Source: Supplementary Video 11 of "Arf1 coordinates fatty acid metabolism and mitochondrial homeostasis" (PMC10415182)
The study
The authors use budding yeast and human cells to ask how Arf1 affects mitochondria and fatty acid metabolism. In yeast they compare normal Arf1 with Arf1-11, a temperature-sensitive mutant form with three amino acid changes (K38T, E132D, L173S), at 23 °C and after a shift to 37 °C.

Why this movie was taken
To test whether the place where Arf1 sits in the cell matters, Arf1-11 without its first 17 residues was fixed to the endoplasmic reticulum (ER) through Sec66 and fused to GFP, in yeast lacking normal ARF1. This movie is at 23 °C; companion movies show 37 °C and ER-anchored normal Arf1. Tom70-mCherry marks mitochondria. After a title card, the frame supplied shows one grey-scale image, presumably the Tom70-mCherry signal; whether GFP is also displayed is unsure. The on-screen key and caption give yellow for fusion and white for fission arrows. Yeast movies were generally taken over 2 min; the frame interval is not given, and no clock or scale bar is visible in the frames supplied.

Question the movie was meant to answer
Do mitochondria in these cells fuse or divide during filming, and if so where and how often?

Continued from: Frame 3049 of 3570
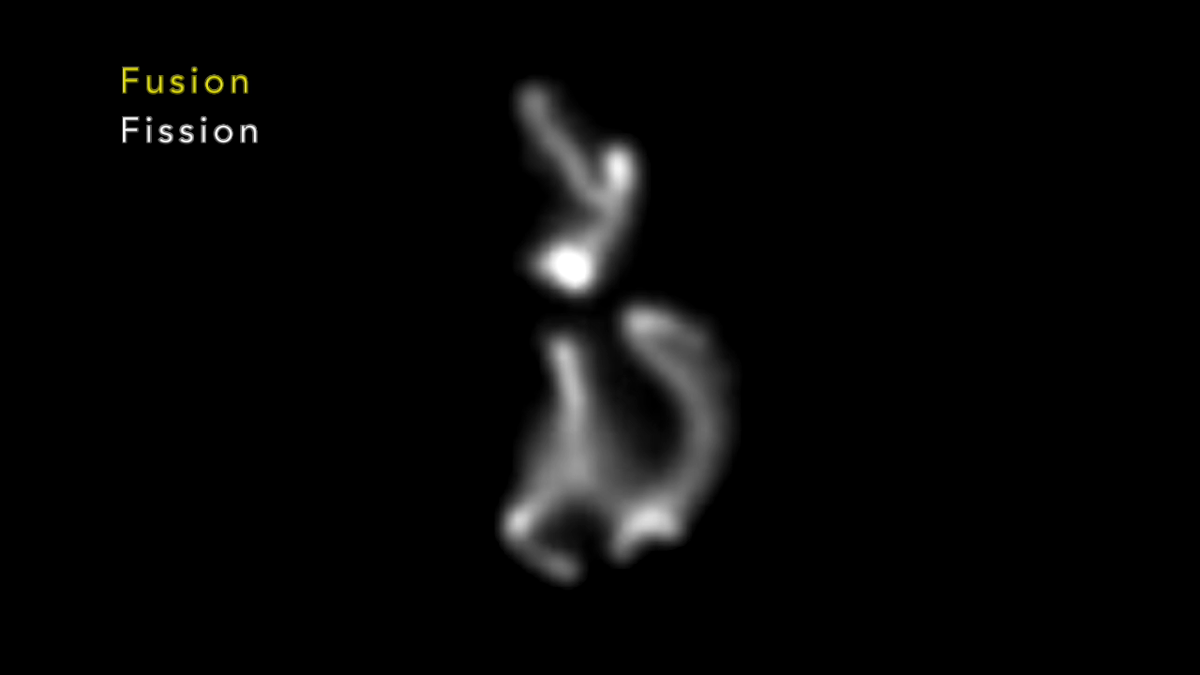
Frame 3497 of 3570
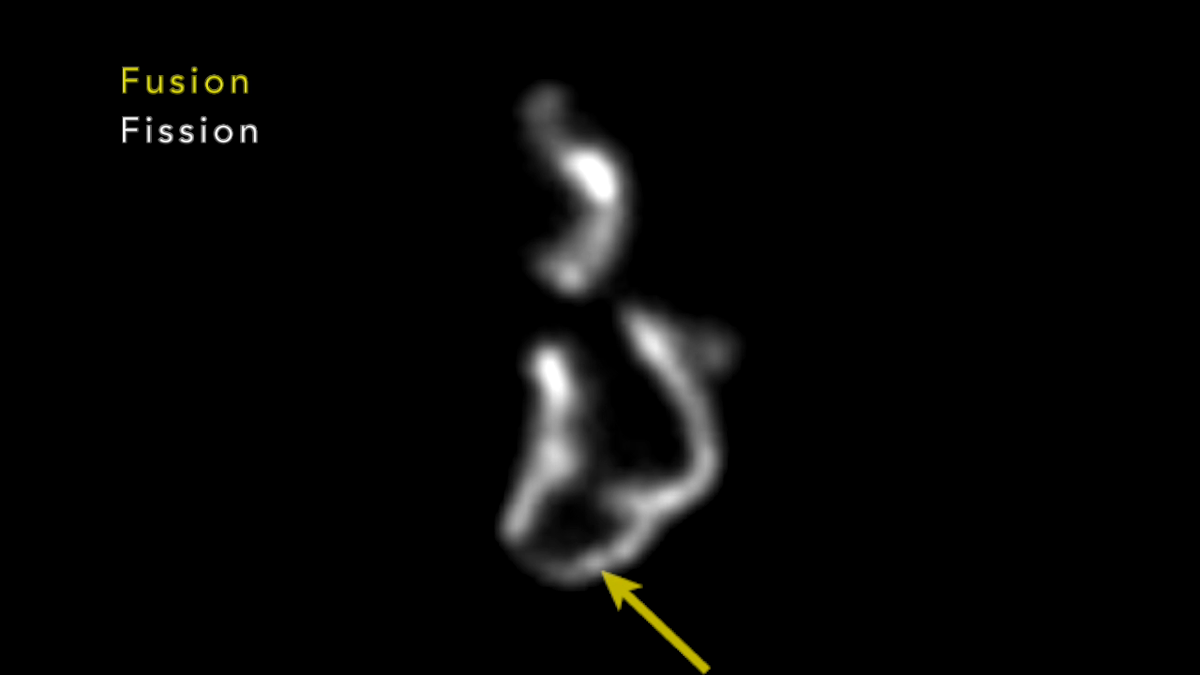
In the larger group, mitochondrial tips fuse at the far pole, and the authors now mark the join. The central tubule's lower limb and the arc first end as separate tips. The arc's tip thins and extends toward the limb, the gap closes, and the two become one continuous curve. The arc's bright end later bulges into the ring beside the dimmer limb, which leaves some room for overlap, but no gap reopens where the tips met. Fzo1 probably tethers and merges the outer membranes. Part of the limb is dim by the end, so continuity all the way to the central tubule is less certain, and Tom70 cannot report inner-membrane fusion.

While the older bridge persists, the two links briefly enclose a ring. The bridge then fades and opens beside the central tubule, repeating the fission already counted. This network therefore trades one connection for another, changing its layout while probably staying joined.

The candidate becomes a marked fusion, giving two fusions and four fissions across three recordings. ER-anchored Arf1-11 at 23 °C thus permits both processes, in this case within one network, but these selected clips give no reliable rates.

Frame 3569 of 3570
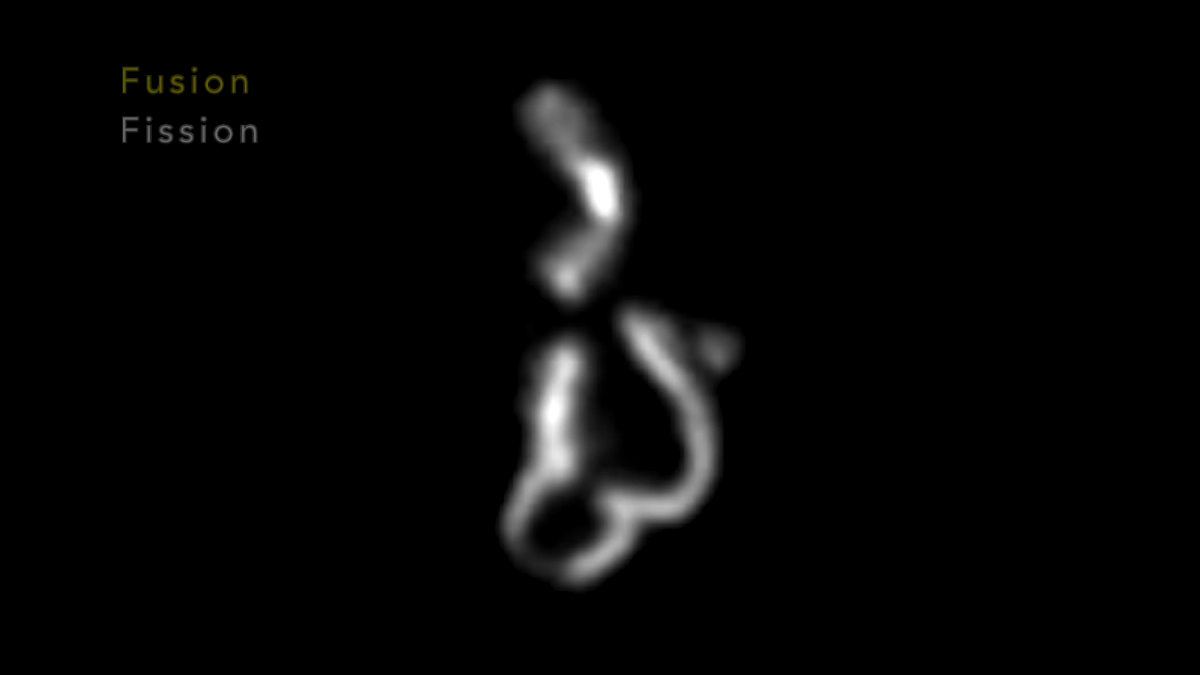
The network ends with its marked cut intact and its marked fusion closed only by a faint strand. The arc keeps the stub left by the old bridge, and although the stub and central tubule lie close, a gap remains, as expected after completed fission. At the far pole, the arc stays bright through the place where the tips met. The dim part is the limb between its bend and that meeting point: it fades further, then a thin strand again closes the loop as the limb bends toward the arc. A limb partly out of focus or stretched thin would explain this while leaving the join whole. A new constriction in the limb, or a limb drawing back after mere overlap, remains possible. The authors' mark supports fusion, but this ending does not prove that the loop stays continuous.

This repeats the first showing, so the final tally is two marked fusions and four marked fissions across three recordings. With Arf1-11 anchored at the ER at 23 °C, mitochondria still both join and divide; whether anchoring changes the balance needs the companion movies.

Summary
Budding yeast keep mitochondria as tubular networks shaped by opposing processes: in other work, Fzo1 fuses outer membranes, Mgm1 inner ones, Ugo1 couples the two (PMC3578726), and Dnm1 cuts. Here Tom70-mCherry shows outer-membrane layout in cells whose Arf1-11 is held at the ER at 23 °C. Three recordings each play twice. There is no clock, but each holds about 60 distinct images, so if it spans the usual 2 min, one image is about 2 s.

In the first (frames 265–1297), one cell's peripheral loop opens, and a freed end reaches across and fuses into a lasting bridge (about 600–615); in its neighbour, an inward branch is cut at its inner end (about 517, marked in the replay). In the second (1393–2433), a hooked tubule end is cut off as a free rod (about 1465–1513), and the long tubule narrows and breaks (about 1813, marked in the replay). In the third (2529–3569), tips at the far pole meet (about 2827, marked in the replay), and a bridge then opens by 2977. Mitochondria start mainly tubular in all three and never collapse into fragments.

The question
The movie partly answers it. Mitochondria do both: the authors mark two fusions and four fissions, counting replays once. Both marked fusions involve tips meeting at a cell pole. Fission occurs at a branch junction, at a hook's bend, along a long tubule, and at a bridge between tubules. The first fusion and the cuts are well supported because their products persist. The third recording's fusion is less secure: no gap reopens where the tips met, but the limb leading to it fades, so overlap is not excluded. Several unmarked gaps, including two in the first cell's loop, could be further cuts or focus changes. "How often" remains unanswered: few selected clips, an uncertain frame interval, and no inner-membrane or ER signal. Companion movies of wild type and of ER-anchored normal Arf1 at 23 °C, and of this strain at 37 °C, also carry both kinds of mark, so an effect of anchoring or temperature would have to be one of rate, which needs counts from unselected cells.

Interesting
1. In the third recording, one network gains a link at its far pole and then loses a nearby bridge some 15–18 images later (about half a minute if the 2 s estimate holds), enclosing a ring in between. In the first, a loop opens and its freed end rejoins elsewhere. Fusion and fission may be locally coordinated, preserving connectivity. Confidence is low: few cases, and one join may be overlap. Volumetric time-lapse of many cells, compared with randomised event positions, would test this.

2. Two of the four cuts open where a side connection meets another tubule (first and third recordings). Junctions may favour constriction, perhaps through ER contact or Dnm1 recruitment. The long tubule instead narrows visibly for about seven images before it parts, near 15 s on the same estimate; in other work, ERMES-marked constrictions in wild-type yeast resolve into separate tips within 15–60 s (PMC3654481). Confidence is low to moderate. Imaging Dnm1 and ER with Tom70, and normalising cuts to available junction and tubule length, would test it.

3. In the second recording, the arm's fresh tip comes against the side of the released rod, which bows toward it, and they part again (about 1711–1825). This could be a brief tip-to-side touch without fusion, or tubules passing at different depths; the ends of the long tubule also stay apart. Confidence is low because filming after the cuts is short. Longer 3D imaging with matrix photoactivation could detect matrix mixing and measure refusion delay, with normal Arf1 and ER-anchored normal Arf1 as controls.

